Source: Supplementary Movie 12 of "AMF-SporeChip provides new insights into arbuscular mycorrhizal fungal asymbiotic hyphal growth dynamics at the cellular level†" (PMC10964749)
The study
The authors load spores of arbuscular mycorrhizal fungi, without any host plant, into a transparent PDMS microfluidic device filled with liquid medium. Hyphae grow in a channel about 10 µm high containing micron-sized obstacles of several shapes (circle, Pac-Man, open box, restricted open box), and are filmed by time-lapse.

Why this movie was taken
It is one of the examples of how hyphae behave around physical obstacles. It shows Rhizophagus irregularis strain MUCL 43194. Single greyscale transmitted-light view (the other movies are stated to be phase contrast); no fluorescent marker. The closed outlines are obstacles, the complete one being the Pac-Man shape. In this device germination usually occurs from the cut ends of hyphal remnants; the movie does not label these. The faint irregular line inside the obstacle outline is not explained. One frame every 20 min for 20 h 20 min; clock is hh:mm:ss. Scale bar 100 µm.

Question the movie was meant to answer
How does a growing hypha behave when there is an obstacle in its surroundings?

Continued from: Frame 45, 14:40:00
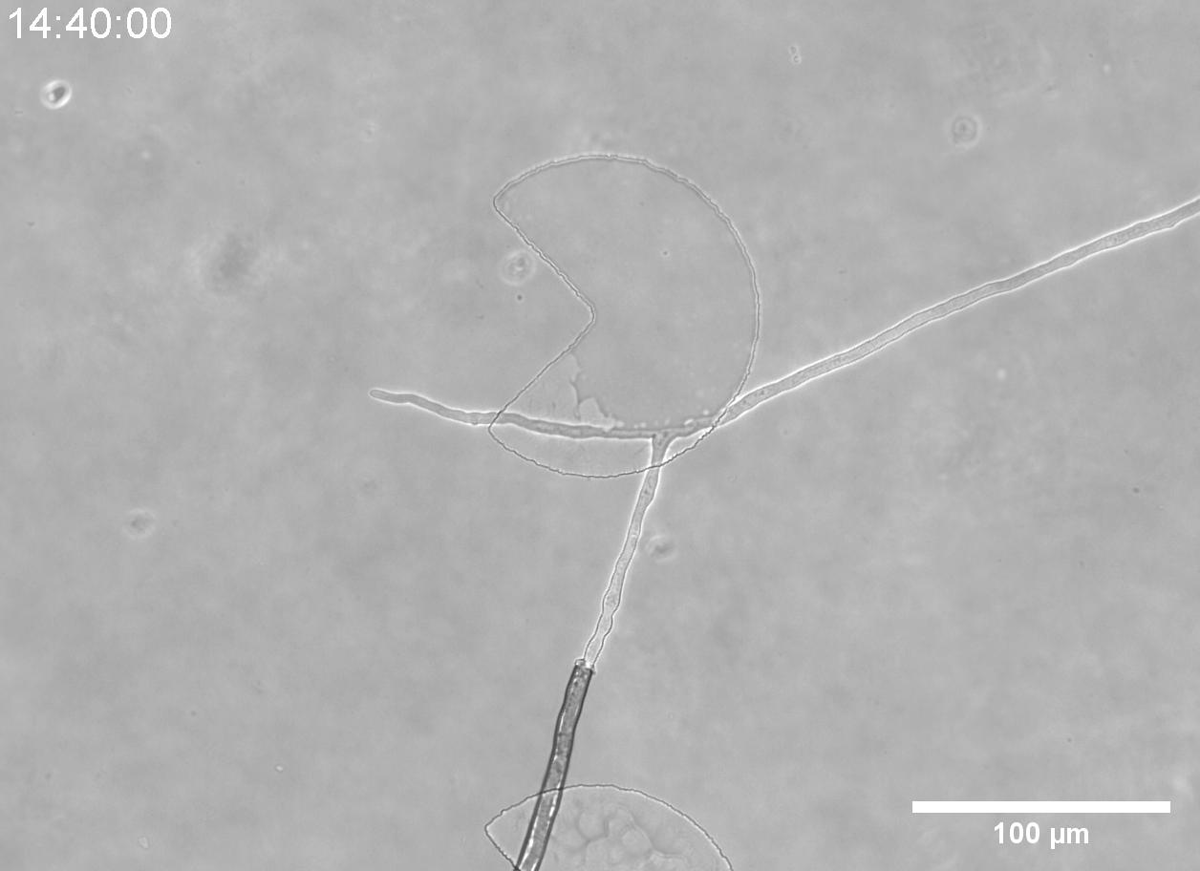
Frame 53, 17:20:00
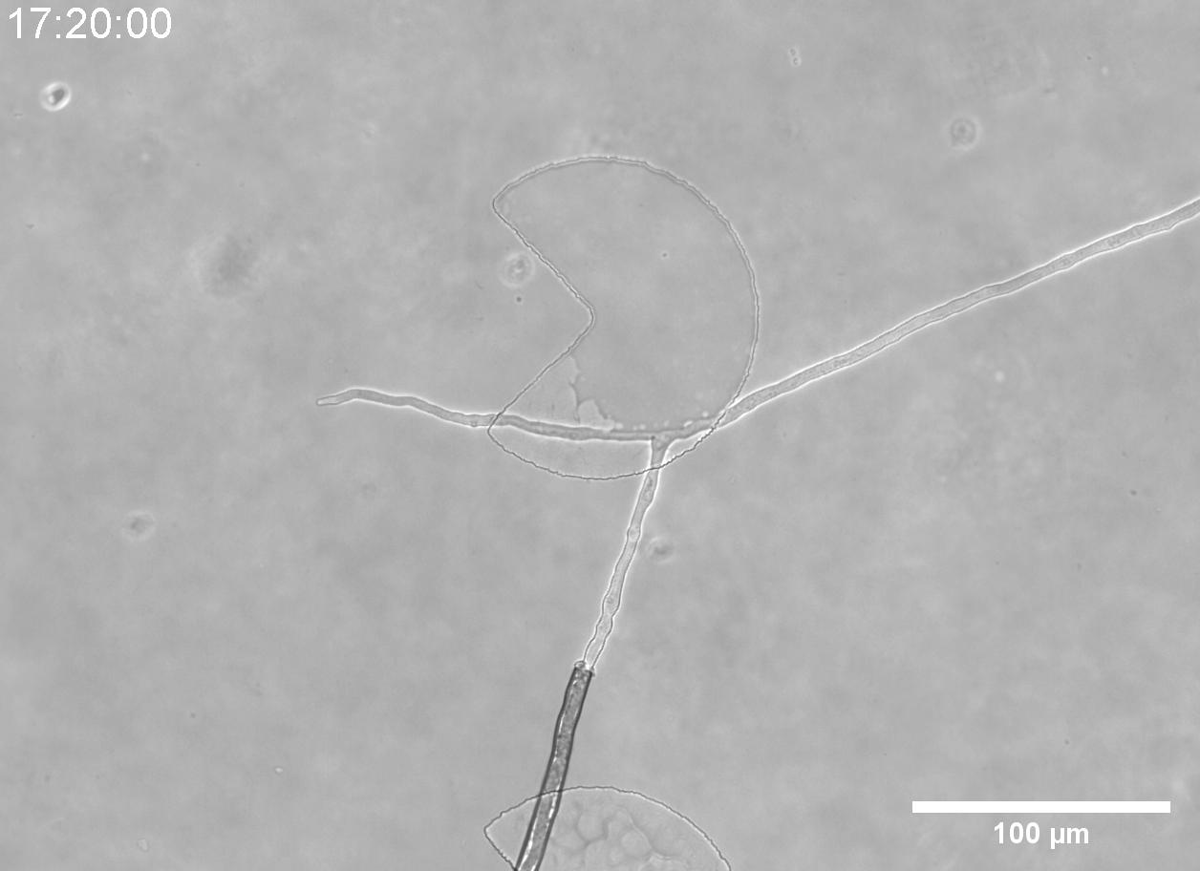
The second arm stops growing: after adding about 7 µm by 15:00 and 12 µm more by 15:40, its apex gains only a micrometre or two and then stays put through 17:20. The newest segment bends about 30° away from the mouth side, so the earlier turn was not a single brief wander. It is only slightly narrower than the tube behind, but from 15:00 its contents turn from dark to pale, before the tip has stopped.

No visible obstacle meets the tip, so the arrest is probably internal. The apex may have become poor in dense cytoplasm, leaving fewer vesicles for growth; a change of height with contact at floor or roof could also alter its contrast. Because this arm slept once and woke, the stop may be reversible.

The rest of the hypha appears alive: granules keep changing position in the leader's tube, so the stop looks local. On the stem, one wall also begins to bulge slightly about 55 µm from the cut end, probably where a growth site is forming. In other work, AM hyphae can withdraw protoplasm behind retention septa and later refill (PMC12712441). I see no septum, and whether the pale tip is a mild withdrawal is unclear. The leader may be drawing supply, but its tip is unseen.

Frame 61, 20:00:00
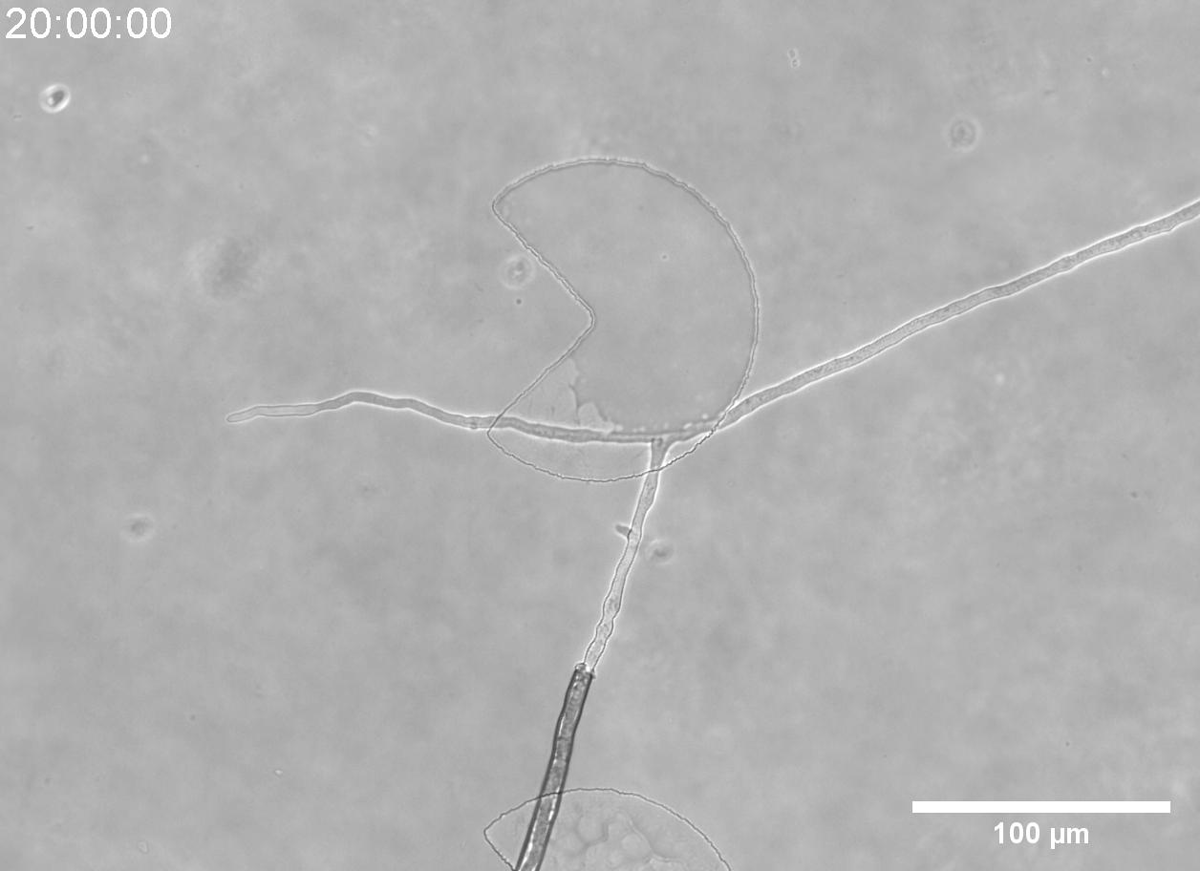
The hypha wakes its second arm again and, almost at the same time, starts a lateral branch on the stem. The arm's apex creeps about 3 µm by 18:20, then accelerates from about 0.2 to 0.5 µm/min, adding roughly 35 µm in all and bending some 20° away from the mouth side by 20:00. The arrest was therefore reversible, as I suspected. Between 18:00 and 19:00 the pale stretch laid down before the arrest darkens to match the older tube, probably because denser cytoplasm refills it as growth resumes. The new tube ahead is pale in turn, and wider than the arrested stretch (about 4.3 against 3.4 µm), consistent with a larger growth zone.

From 18:40 a bud breaks out at the bulge on the stem, reaching about 6 µm by 20:00. It lies about 55 µm from the cut end, near where the tip stood at 00:00, so wall that seemed set there has been softened and a new growth point assembled. Its progressive enlargement makes debris unlikely.

Two sites activating together suggests a shared rise in supply or turgor, perhaps because the unseen leader slowed; neither is measured. The bud arises 25 µm outside the pillar, so branching here does not require local contact.

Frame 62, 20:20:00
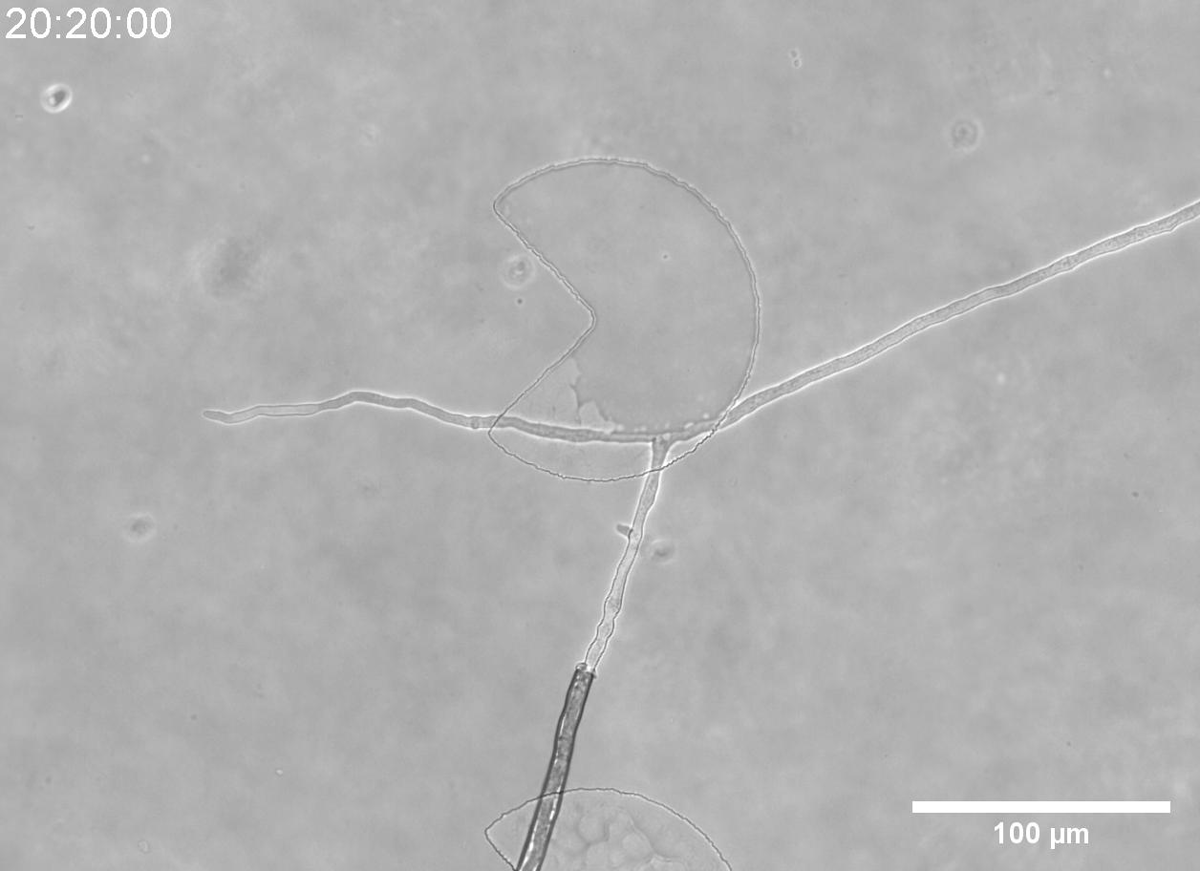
The second arm keeps growing at its apex, adding about 9 µm in 20 min, or roughly 0.45 µm/min. Its recovery has therefore settled at the pace it held before the arrest, probably because vesicle supply has levelled off. The tip swings about 30° back toward the mouth side, again without touching a visible obstacle. The newest segment also looks darker than the pale tube behind it, as some earlier stretches do. The arm is possibly changing height and being turned by floor or roof, though an internally wandering growth point remains plausible.

The bud on the stem does not lengthen measurably, so the two sites are not advancing together now. This weakens my idea of a shared rise in supply, but one interval cannot show that the bud has arrested.

In this example, the hypha passes the obstacle's outer edge, forks at the internal line and sends out two nearly opposite explorers, without entering the mouth. Branching at contact fits the sequence, but one hypha cannot prove that contact caused it.

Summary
A *Rhizophagus irregularis* hypha regrows from what is probably the cut end of an old remnant and explores without a host, presumably on stored reserves. Fixed bends and bulges in the older tube show that it extends at its apices. It reaches the Pac-Man pillar by 02:40, is across the outline by 03:20, probably through a poorly sealed gap, and is turned at the faint internal line near 04:00. The leading arm exits by 05:20, grows at about 0.3 to 0.7 µm/min along a lasting new heading, and leaves view by 11:20. From 06:00 a second arm grows the opposite way from the bend, making a T; it adds about 20 µm along the line by 07:20, stalls until about 11:20, then emerges beside the lower jaw by 13:00. It wanders, arrests from about 16:00 to 18:00, then recovers to about 0.45 µm/min. A lateral bud breaks out on the stem from 18:40. Each apex thus switches activity separately, probably through local vesicle supply and polarity within connected cytoplasm.

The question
The movie answers partly. This hypha approaches without turning or branching (00:00 to 02:40), so it shows no sign of sensing the pillar at a distance. The outer edge does not stop it. The internal line, hit at about 75°, does: the apex is turned along it from 04:00, and from 06:00 a second arm leaves the contact site the other way. The authors call the event "hit and split". In Neurospora, hits steeper than 35° split the apex within minutes and erase directional memory (PMC6613077). Here the leader likewise does not regain its old heading, but the second arm appears about 2 h after contact, more like a delayed branch. The leader keeps its new direction in open medium instead of following the convex wall, and by 13:00 the second arm leaves the opposite way, bypassing the mouth. Contact therefore fits redirection plus branching. However, the effective barrier may be a bonding edge rather than the designed wall, and one hypha cannot establish causation or typical behaviour.

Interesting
1. The second arm sleeps and wakes twice. Its tip turns pale at 15:00, before the second stop, and that same stretch darkens again between 18:00 and 19:00 as growth resumes; at 20:20 a sharp change from dark to pale contents still lies near its arrest point. This could mean local thinning and refilling of cytoplasm, or a vacuole or septum there. The pauses and the darkening are clear; the cause is uncertain, since a change of height could contribute. Membrane, vacuole and wall dyes, with the leader's tip kept in view, would test this and competition between tips.

2. The bud forms almost exactly where the apex stood at 00:00. A former tip position may leave a site that can branch later. The position is clear, but one bud could be coincidence. Mapping growth pauses against later branches in many hyphae, with nuclei labelled, would test it.

3. Small spots along the internal line brighten beside the hypha, two of them sharply at 04:40 to 05:00 as the leader squeezes past, and persist; fainter ones were there before contact. The hypha may be prying at a weak bond, opening fluid pockets; exudate or optical effects are alternatives. The timing is clear, but my confidence in the cause is low. Fluorescent medium, confocal sections and pillars of known bond strength would test it.

